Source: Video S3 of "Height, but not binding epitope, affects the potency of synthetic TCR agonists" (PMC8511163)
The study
The authors attach anti-TCR/CD3 antibody fragments (Fab′) to a glass-supported lipid bilayer through DNA tethers, add T cells, and test how the site bound on the receptor and the tether length matter for T cell signalling.

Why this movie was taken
It is part of the basic description of how single ligands behave under a live cell. Primary mouse CD4+ effector T cells expressing the AND TCR are added at 37°C to a bilayer carrying the adhesion protein ICAM-1 and Fab′-DNA labelled with one Atto647N dye per molecule; which Fab′ is used here is not stated. Left, labelled RICM: reflection interference contrast, showing the cell's contact with the bilayer. Right, labelled Fab-DNA: TIRF fluorescence of the ligand. The methods describe a 500 ms exposure, which resolves slow-moving ligand and blurs fast-diffusing ligand, with images 10 s apart. The yellow dashed line probably marks the cell footprint. The printed clock runs from 00:00 to 04:10, presumably min:s. Scale bar 5 µm.

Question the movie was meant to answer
How does the cell's contact with the bilayer change over time, and where, when and for how long is resolved ligand signal seen, and does it move?

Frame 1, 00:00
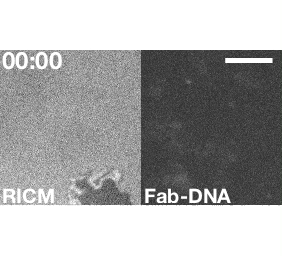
A CD4+ effector T cell is meeting an artificial antigen-presenting surface. ICAM-1 in the fluid bilayer engages the integrin LFA-1 and supports adhesion and crawling, while the Fab′, held to the lipid by a DNA tether, takes the place of peptide-MHC and binds the TCR/CD3 complex. A free ligand diffuses with the lipids and smears out during a 500 ms exposure. Once bound, it should be slowed by the receptor, so its single dye can register as a discrete spot. Spots under the cell would therefore report probable binding, and their persistence and movement would show how long the ligand stays held and how the receptor travels.

At the start, one cell has already made contact at the edge of the field, where its membrane lies close enough to the bilayer to darken the RICM. Its border is lobed, with bright fringes where membrane probably stands farther off the bilayer, as expected of an active, ruffling edge. The rest of the bilayer is cell-free. There the Fab′ gives mostly faint, diffuse patches, consistent with fast-moving ligand. One weak compact spot lies well away from the cell, so slow or stuck ligand can occur without a receptor. No clear ligand spot stands out under the visible part of the cell yet.

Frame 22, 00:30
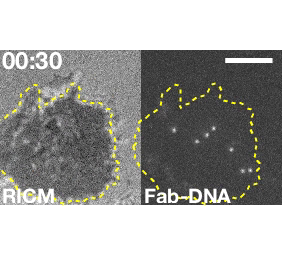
The T cell is spreading over the bilayer, and its growing contact gives TCRs access to ligand. By 00:10 the cell at the field edge is gone and a small footprint, about 4 by 6 µm, lies in open bilayer. This is probably a newly landing cell, though a 10 s gap cannot exclude movement of the first one. The contact reaches about 10 by 12 µm by 00:20 and about 13 µm across by 00:30. Actin-driven protrusion and LFA-1 binding to ICAM-1 probably power this. Bright RICM patches inside the contact at 00:20, probably raised membrane, give way to smaller flecks as the membrane settles closer.

Discrete Fab′ spots follow: none at 00:10, two near one margin at 00:20, seven at 00:30, all inside the footprint. Their similar brightness fits single dyes, and their confinement to the contact favours slowing by receptor binding over ligand stuck to the glass. Individual spots cannot yet be matched between time points, so dwell time and movement remain open.

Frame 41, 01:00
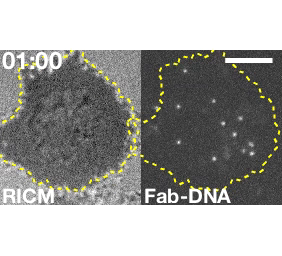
The TCRs now appear to hold single ligands for tens of seconds and carry them as the cell shifts. From 00:40 the spots keep a recognisable arrangement, so most can be matched: six probably last through 01:00, and several of these may date from 00:30. That gives a minimum dwell time. At least one earlier spot vanishes, through unbinding, bleaching or faster motion.

The matched spots mostly drift the same way, about 1 to 3 µm in 20 to 30 s, toward the side where the cell pushes out lobes while its opposite margin withdraws. The contact's middle moves about as far, so the ligands ride with the cell. The best-matched spots also come about a tenth closer together between 00:40 and 01:00 while the contact widens. Ligand stuck to glass would keep its spacing, even if the stage drifted, so this favours receptor-bound ligand coupled to the actin cortex and hints that gathering has begun, though no central group is visible.

The contact still changes shape but exceeds 14 µm across by 01:00, and the flecks fade as membrane settles closer. Resolved ligands inside rise from seven to about eleven, so new binding outpaces loss.

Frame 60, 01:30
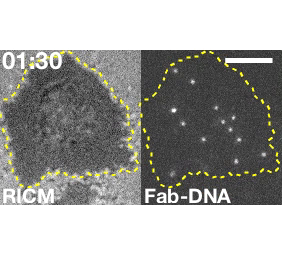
The T cell has stopped gaining area and now clearly draws its bound ligands inward. About ten of the Fab′ spots can be matched across these 30 s, and most move toward the contact centre from different sides, from a few tenths of a µm to about 2 µm. Spots near the centre move least, and one near a protruding corner moves outward with it. The spots' spacing falls about 6% every 10 s after 01:10 while the contact hardly shrinks, so neither whole-cell drift nor a smaller contact explains it. TCR-ligand complexes coupled to centripetal actin flow would; single peptide-MHC bound to TCR is swept inward in this way in AND T cells (PMC3701909).

Two ligands lying side by side at 01:10 become one spot nearly twice as bright by 01:30. They have probably come within the resolution limit, which does not prove that they share a cluster.

If the earlier matches hold, some ligands have stayed bound for about a minute. New spots, mostly peripheral, bring the count to about thirteen.

The contact withdraws one margin between corner lobes, and its evenly dark rim surrounds a mottled centre, where membrane probably sits slightly higher. Beyond that margin a separate patch of close contact appears amid mottled membrane by 01:20; it may be a neighbouring cell or a detached part of this one.

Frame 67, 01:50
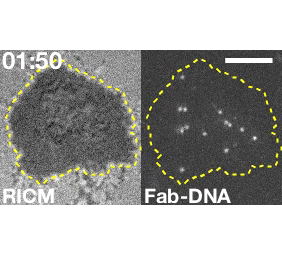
The T cell keeps drawing its receptor-bound ligands inward while trimming its contact. About eleven Fab′ spots can be matched across these 20 s. Those nearer the margin travel about 1 to 2 µm inward, whereas the more central ones shift only about 0.3 to 0.7 µm. Two ligands on the side away from the retreating corners move about 1.5 to 2 µm while the margin beside them withdraws much less, so edge retraction alone cannot explain it. Coupling of TCRs to centripetal actin flow remains the likely mechanism.

The merged bright spot resolves into two about 1 µm apart by 01:40, and they are back to about 0.6 µm apart at 01:50. Those ligands had therefore come close without locking into a stable cluster.

One peripheral spot disappears and another dims, while a new one appears beside an older ligand. The count stays near thirteen, so gain and loss now roughly balance.

The footprint loses about a tenth of its area and becomes rounder, withdrawing two corners while advancing about 1 µm at another edge, so the cell is still remodelling its adhesion. The separate patch of close contact beyond the notched margin, still about 3 µm wide at 01:40, breaks into mottled membrane by 01:50 without joining the main contact.

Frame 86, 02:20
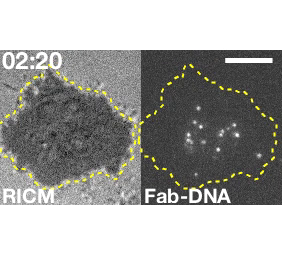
The T cell has now gathered most of its bound ligands, presumably with their TCRs, into a central zone. By 02:20 all but two Fab′ spots lie within about 5 by 5 µm, yet most remain separate, so this is concentration rather than a fused cluster.

Transport looks faster at the periphery. Between 02:00 and 02:10, matched ligands more than 3 µm from the contact's middle move inward by a median of about 0.7 µm, those nearer by about 0.2 µm. This fits actin-driven transport, whose inward rate is known to differ between outer and inner zones of the synapse (PMC5560663). One marginal ligand may jump about 2.4 µm by 02:00, but the spot could instead be a ligand last clear at 01:40 that was dark for one exposure. Between 02:10 and 02:20 many central spots shift together by about 0.6 µm, a movement the contact's middle only partly shares.

A lobe extends by 02:00 and withdraws by 02:20. A new spot near the margin on that side at 02:00 travels about 1.7 µm inward, so fresh ligand is probably still being captured at the edge. The other outlying ligand instead slides along its margin and dims.

The count rises to about fifteen. Dark RICM arcs parallel to one margin may mark membrane folds or underlying actin arcs, while that margin partly lifts.

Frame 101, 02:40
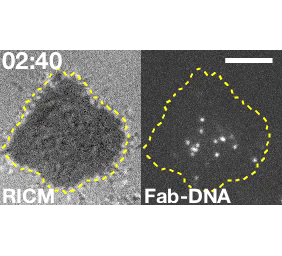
The T cell is trimming its contact while its central ligands gather more slowly. The footprint narrows from about 14.5 to 13.3 µm as several corners withdraw, and bright RICM patches along one shrinking margin suggest that membrane is peeling off the bilayer.

Most central Fab′ spots shift about 0.5 to 1.2 µm in a shared direction. The contact's middle moves the same general way but only about 0.3 µm, so the bound TCRs are not simply riding with a shifting cell: the cortex that holds them probably slides within the contact. The group also tightens slightly, mostly after 02:30, when the outermost central ligands move inward.

One outlying ligand moves only about 0.7 µm while the margin retracts almost to it, so it is not pulled strongly inward; weaker coupling to actin flow is possible. Two ligands, separate at 02:30, probably overlap as a brighter spot by 02:40, again without proving a cluster. The count falls slightly to about thirteen or fourteen, so unbinding, bleaching or overlap now matches or exceeds capture.

The RICM arcs seen at 02:20 are gone by 02:30, and a dark band lies near the same margin at 02:40, so these features are transient.

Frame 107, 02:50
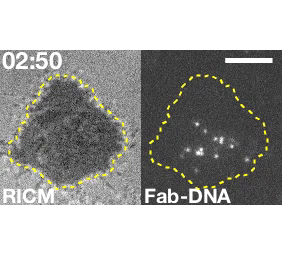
The T cell keeps shrinking its contact and again pulls bound ligands inward, including the ones still outside the central group. The footprint shortens by about 1 µm in both directions as the tips of two lobes withdraw and one side notches in. The outlying Fab′ that seemed poorly coupled at 02:40 now moves about 0.8 µm inward, so its lag was brief rather than a lasting lack of coupling. Another near the opposite margin travels a similar distance while the edge beside it barely moves, so retraction alone does not explain it. Ligands approach from several sides, as centripetal actin flow acting on bound TCRs would produce.

The brighter spot resolves into two about 0.4 µm apart, another approach without lasting fusion. The count stays near fourteen, with a dim spot newly visible beside the group.

A thin bright RICM line with a dark band beneath now crosses the base of the narrowing lobe, probably a membrane fold where the cortex contracts.

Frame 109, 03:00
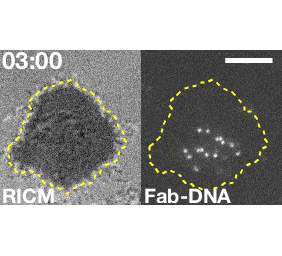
The T cell has now drawn nearly all of its bound ligands into the central group. The outlying Fab′ near the notched margin probably makes a 1.1 µm inward step to join it, the fastest movement this interval, and the ligand nearest the narrowed lobe moves about 0.7 µm inward. Most spots already inside shift less than 0.3 µm, so peripheral transport still outpaces central transport.

RICM bands now curve across the lobe's base, parallel to its margin. If one is the fold seen at 02:50, it has moved roughly 1 µm inward, behind the inward-moving ligand. Contractile actin arcs bending the membrane could explain both, but actin is not imaged.

The tight trio loosens as one ligand probably separates by about 0.5 µm, so proximity still does not mean locking. About fourteen clear spots persist, with a faint one near the margin.

Net shrinkage pauses: the lobe tip and one corner withdraw while the opposite edge advances about 0.5 µm.

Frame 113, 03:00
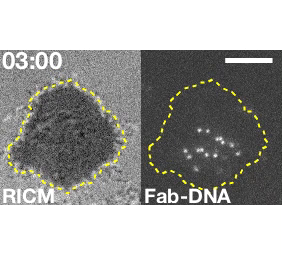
The T cell shows no new behaviour here, because the clock still reads 03:00 and both the contact and every Fab′ spot are unchanged. This is the same recorded moment, so the stillness does not mean that the bound TCRs have stopped moving, and it adds nothing to the ligands' dwell times.

The held moment does show how the contact is organised. The fourteen clear ligands occupy about 5.6 by 4.2 µm, centred roughly 1.5 µm from the middle of the footprint, away from the narrowed lobe. The lobe adheres closely yet holds no clear ligand spot, and the curved RICM bands lie between its tip and the ligand group. That fits earlier inward clearance of bound TCRs from this side, possibly by contractile actin arcs, although few ligands landing there would look similar.

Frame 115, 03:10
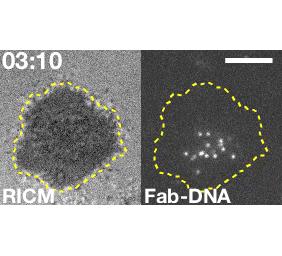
The T cell stops narrowing its lobe and pushes new membrane into the recesses on both sides of it by roughly 0.7 to 0.9 µm, while a neighbouring corner and the lobe tip withdraw. Protrusion and retraction together leave a rounder, slightly smaller contact. The curved RICM bands have gone, so that membrane lay raised for only about 10 to 20 s, which favours a passing fold over a stable structure.

The TCRs keep carrying bound ligands inward from the outer side of the group: one Fab′ moves about 0.6 µm, and its neighbour probably about 1 µm. Two ligands near the lower middle barely move, while the pair facing the lobe shifts 0.3 to 0.4 µm away from it. The outlying ligand on the opposite side drifts similarly toward its own margin, so transport is not purely convergent.

Two neighbours now probably overlap as one brighter spot. Another spot appears in an empty gap, either newly captured or a member of the trio that moved about 1.2 µm.

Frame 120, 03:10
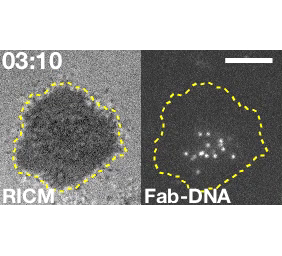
The T cell shows no new behaviour here. The clock still reads 03:10, and the contact and every Fab′ spot are unchanged, so this is the same recorded moment and adds nothing to dwell time or motion.

The held moment does show that the bound ligands are not all equally confined. Most Fab′ spots are compact, as expected if the TCR holds them nearly still through the 500 ms exposure. One dim spot beside the probable overlapping pair is instead stretched over about 0.7 µm, and the outlying ligand is dimmer and broader than most. The stretched spot could be a ligand that moved during the exposure, perhaps while binding, unbinding or held by a weakly anchored receptor, or two dim neighbours; one image cannot decide.

Including the outlying ligand, the group spans about 5.0 by 3.9 µm within a footprint nearly 12 µm across, slightly tighter than at 03:00 but still made of mostly separate ligands.

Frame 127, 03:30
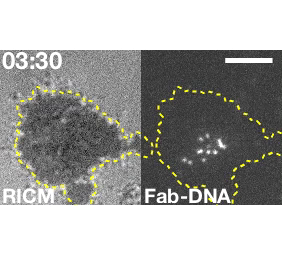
The T cell draws its bound ligands into a tighter group while breaking its rounder outline with two new narrow extensions. Including outliers, the resolved Fab′ spots now span about 4.0 by 2.8 µm, down from 5.0 by 3.9. The outlying ligand that had drifted toward its margin reverses, moving about 0.5 µm inward by 03:20 and 0.9 µm more by 03:30, so that drift was temporary. On another side, a peripheral ligand probably moves about 1.2 µm to reach the central trio. Together they form a bright streak by 03:30, probably several unresolved dyes, so the drop to roughly ten distinguishable spots need not mean unbinding. Convergence from different sides again favours centripetal actin transport.

Between 03:20 and 03:30, close contact appears in two extensions reaching the field edge, while other margins withdraw. A bright RICM seam separates one from the main contact: it may be a protrusion with raised membrane at its base, or a neighbouring cell. Neither holds a clear ligand spot yet.

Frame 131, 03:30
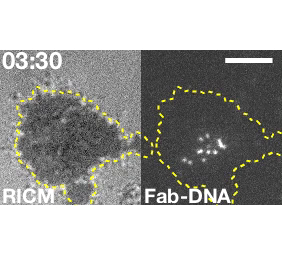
The T cell shows no new behaviour here. The clock still reads 03:30, and the contact, both extensions and every Fab′ spot are unchanged, so this is the same recorded moment and adds nothing to dwell time or motion.

The held moment does help interpret the bright streak. It is roughly 1 µm long and brighter than its neighbours, whereas a single ligand moving during the 500 ms exposure would spread its light and look dimmer. Several receptor-bound ligands lying within a few hundred nanometres of one another therefore fit better, though whether their TCRs are physically linked cannot be told.

Close membrane contact alone does not produce resolved ligand: most of the dark RICM footprint, including its wide periphery, holds no clear spot. That fits inward transport of bound TCRs with little recent capture at the edge. The group lies a little over 1 µm from the middle of the main contact, so gathering is not precisely central.

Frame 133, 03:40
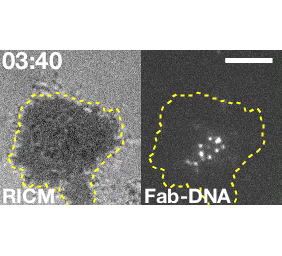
The T cell keeps its bound ligands gathered while redirecting its protrusion. Its extension past the field edge loses close contact, and the margin beside its base advances roughly 1 µm, as does the margin on the opposite side. The top edge withdraws. Most of the bright seam at the base of the remaining extension disappears, leaving nearly continuous close contact. This makes a protrusion whose raised base has settled more likely than a neighbouring cell. It still shows no clear ligand spot, though the label hides part of it.

The TCRs probably carry the outlying pair of Fab′ spots about 0.5 to 0.6 µm inward, and the two upper ligands also approach the group, while several others shift only about 0.3 µm. Convergence from two sides still fits centripetal actin transport. The group tightens slightly, to about 3.7 by 2.6 µm.

The bright streak resolves into a compact bright spot and a dimmer one about 0.9 µm away, so these ligands were not all locked together. Faint smears outside the group may be faster-moving or briefly bound ligand.

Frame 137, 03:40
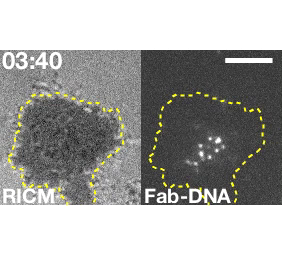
The T cell shows no new behaviour here. The clock still reads 03:40, and the contact and every Fab′ spot are unchanged, so this is the same recorded moment and adds nothing to dwell time or motion.

The held moment does suggest how the cell is withdrawing its top edge. Bright and dark RICM fringes lie up to about 1 µm beyond the outlined contact there, so some membrane probably still overhangs the bilayer after losing close adhesion. That fits peeling or ruffling better than complete retraction of this edge. The remaining extension is paler than the main contact, so its membrane may sit slightly higher, which could make ligand capture there less likely.

The gathered ligands lie under dark, finely mottled membrane with no distinct RICM feature of its own. Concentrating these few TCR-ligand complexes has therefore not visibly reshaped the contact at this resolution.

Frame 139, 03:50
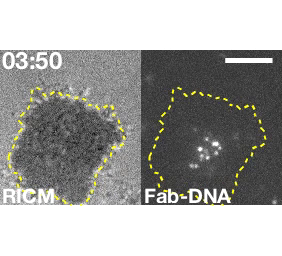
The T cell absorbs its remaining extension into the main contact. The recess beside its base fills, while the tip, which ran past the field edge, now ends about at it. Continuous dark contact through its base supports reading it as a protrusion rather than a neighbouring cell. The margin next to it advances roughly 0.5 µm as the opposite upper corners narrow, so adhesion shifts toward that side.

The TCRs probably carry most bound ligands about 0.25 to 0.6 µm the same way, as expected if they ride with the cell's cortex. Spots on opposite flanks also move toward each other, narrowing the group from about 3.7 to 3.0 µm, so weak convergence continues. The outermost ligand moves most.

About nine clear spots persist. One brightens while its neighbour dims, perhaps because two ligands now overlap. A compact spot also appears outside the contact, near the field edge. Mottled RICM there suggests membrane overlying the bilayer, so the ligand could be held by another cell's TCR rather than merely stuck.

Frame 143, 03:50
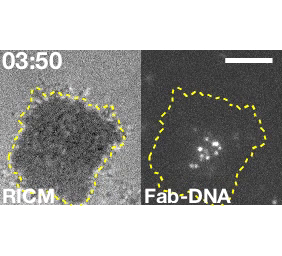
The T cell shows no new behaviour here. The clock still reads 03:50, and the contact and every Fab′ spot are unchanged, so this is the same recorded moment and adds nothing to dwell time or motion.

The held moment does show that the TCRs have brought bound ligands close together without merging most of them. About nine clear spots lie within roughly 3 by 3 µm of a footprint about 12 µm across, yet many neighbours remain 0.4 to 0.7 µm apart. The group now sits a little under 1 µm from the footprint's middle, nearer than at 03:00, though the contact's own reshaping could account for part of that.

At the two upper corners, pale and bright RICM texture fills the outline, while the evenly dark contact ends about 0.5 to 1 µm inside it. Membrane there is probably raised, as expected if these corners are peeling off or ruffling.

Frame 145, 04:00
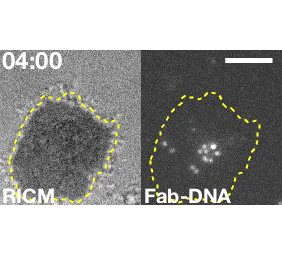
The T cell probably captures fresh ligand near one margin while its TCRs tighten the established group. Two Fab′ spots appear about 1 and 2 µm inside an edge that had held none, and that edge barely moves. They lie roughly 3 µm from the group, and no central spots are missing to account for them. New binding by peripheral TCRs fits best, so late capture has not stopped.

Seven main spots contract from about 2.1 by 2.0 to 1.8 by 1.5 µm, the outermost moving about 0.8 µm inward, consistent with continued centripetal transport. A spot that had brightened dims as a neighbour becomes clear 0.6 µm away, probably as two overlapping ligands separate. The nearby outlying pair does not converge: one member moves about 0.5 µm away.

The upper corners withdraw by about 1 µm or more and the lower extension shortens slightly, while a recess fills. The contact becomes smaller and smoother, about 11.5 µm across.

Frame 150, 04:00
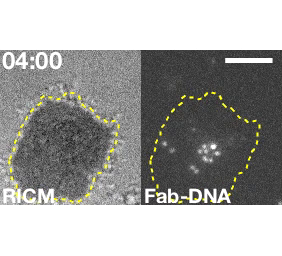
The T cell shows no new behaviour here. The clock still reads 04:00, and the contact and every Fab′ spot are unchanged, so this is the same recorded moment and adds nothing to dwell time or motion.

The held moment does show how far gathering has gone. The seven main ligands are now centred only about 0.5 µm from the footprint's middle, closer than at 03:50, although the contact's own trimming probably contributes. Neighbours mostly remain about 0.6 µm or more apart, so their TCRs are concentrated without evident fusion into one cluster.

The two new peripheral ligands lie under dark RICM, the outer one only about 1 µm inside its edge. Membrane there is close enough for TCRs to reach tethered ligand, which supports recent capture at the rim. A third spot, about a third as bright as most, lies over 2 µm from the group. A similar dim spot lay within 0.3 µm of it at 03:50, so this is probably one ligand held for at least 10 s rather than a momentary encounter; it may be mobile enough to spread its light or sit higher above the bilayer.

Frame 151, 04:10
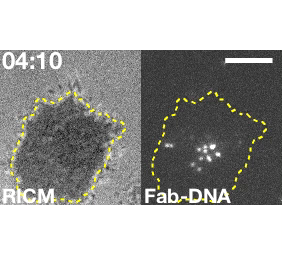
The T cell now holds its gathered ligands almost still while its edge sharpens into new corners. Four or five central Fab′ spots shift only about 0.2 µm or less, and the group's centre stays put, so its TCRs seem near the end of inward transport. One lower spot may have moved about 0.4 µm outward, unless two ligands overlapped and a new one bound.

The outlying pair that lagged at 04:00 now moves about 0.3 to 0.4 µm inward, though its members spread apart. The two late-captured ligands persist for at least 10 s, supporting TCR binding. The outer one moves about 0.3 µm inward and the other mainly along the margin, to within about 0.5 µm of each other. The dim spot, present at 03:50 and 04:00, is gone from its place; it may have unbound or bleached, or be the still fainter signal nearly 1 µm closer to the group.

The footprint pushes out pointed top and side corners by roughly 0.7 µm and fills the recess between them, while neighbouring edges withdraw slightly. The pale side tip is probably loosely adhered. Adhesion is still being remodelled around the quieter ligand group.

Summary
The T cell adheres through LFA-1 binding bilayer ICAM-1, while its TCRs capture DNA-tethered Fab′. Capture slows a ligand enough for one dye to appear as a spot. Between 00:10 and 00:30 the contact grew from about 4 by 6 µm to 13 µm across. It peaked near 140 µm² around 01:00, shrank to about 113 µm² by 02:20 and 88 µm² by 02:50, then stayed near 80 to 90 µm² in the field while lobes came and went. Ligand spots rose from none at 00:10 to seven at 00:30 and about fifteen by 02:00. At first they moved mainly with the cell, drawing slightly together by 01:00. From about 01:10 they converged clearly from several sides, probably through TCR coupling to centripetal actin flow, though actin was not imaged. The main group's root-mean-square spread fell from about 4.1 µm at 01:10 to 1.4 µm at 03:50, while the contact's equivalent radius fell only about a fifth, so shrinkage alone cannot explain gathering. Most ligands stayed separate. By 04:10 the central group was almost still, while two ligands probably captured around 04:00 persisted near the edge.

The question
The movie answers this partly. Contact history is clear: spreading from 00:10 to 01:00, net shrinkage until about 02:50, then remodelling at nearly constant area. Place and timing are also clear: resolved ligand appears almost entirely inside the footprint, first at 00:20, after contact forms. A weak compact spot on bare bilayer (00:00) shows that not every spot must be receptor-bound; another outside at 03:50 lies near mottled membrane. The spots do move, with gathering from 01:10 until about 04:00, slower across 02:20–02:30. Duration is bounded from below: several ligands last about a minute, and one isolated outlying ligand, more than 1 µm from any other clear spot, can probably be followed from 01:30 to 03:20. The 10 s gaps, crowding and overlap make central tracks uncertain, and disappearance could be unbinding, bleaching or faster motion.

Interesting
1. Ligands approach without lasting fusion. Pairs overlapped at 01:30 and 02:40, then separated to about 1 and 0.4 µm. Sparse bound TCRs may be transported singly rather than locked into clusters, as reported for single peptide-MHC bound to TCR (PMC3701909). Fairly confident of separation, less of each spot's identity. Test: two-colour Fab′, faster tracking, and labelled TCR to reveal unliganded receptors.

2. Transport looks faster near the edge. Across 01:10–02:10, ligands more than 3 µm from the contact's middle moved inward by a median of about 0.5 to 0.7 µm per 10 s, against roughly 0.1 to 0.2 µm for those nearer. Inward actin flow differs between outer and inner synapse zones in other work (PMC5560663). Moderately confident, because matching is uncertain and the edge also retracts. Test: image F-actin with Fab′ at about 1 s intervals, subtract cell motion, and perturb actin or myosin II.

3. Capture may depend on lobes and membrane height. A spot appeared near the margin beside a transient lobe at 02:00 and two near an edge at 04:00, yet much close contact held none. Perhaps fresh protrusions expose unoccupied TCRs; sparse ligand and chance are equally possible. Low confidence. Test: map many first appearances against edge motion and quantitative membrane height, normalised to contact area and ligand density.

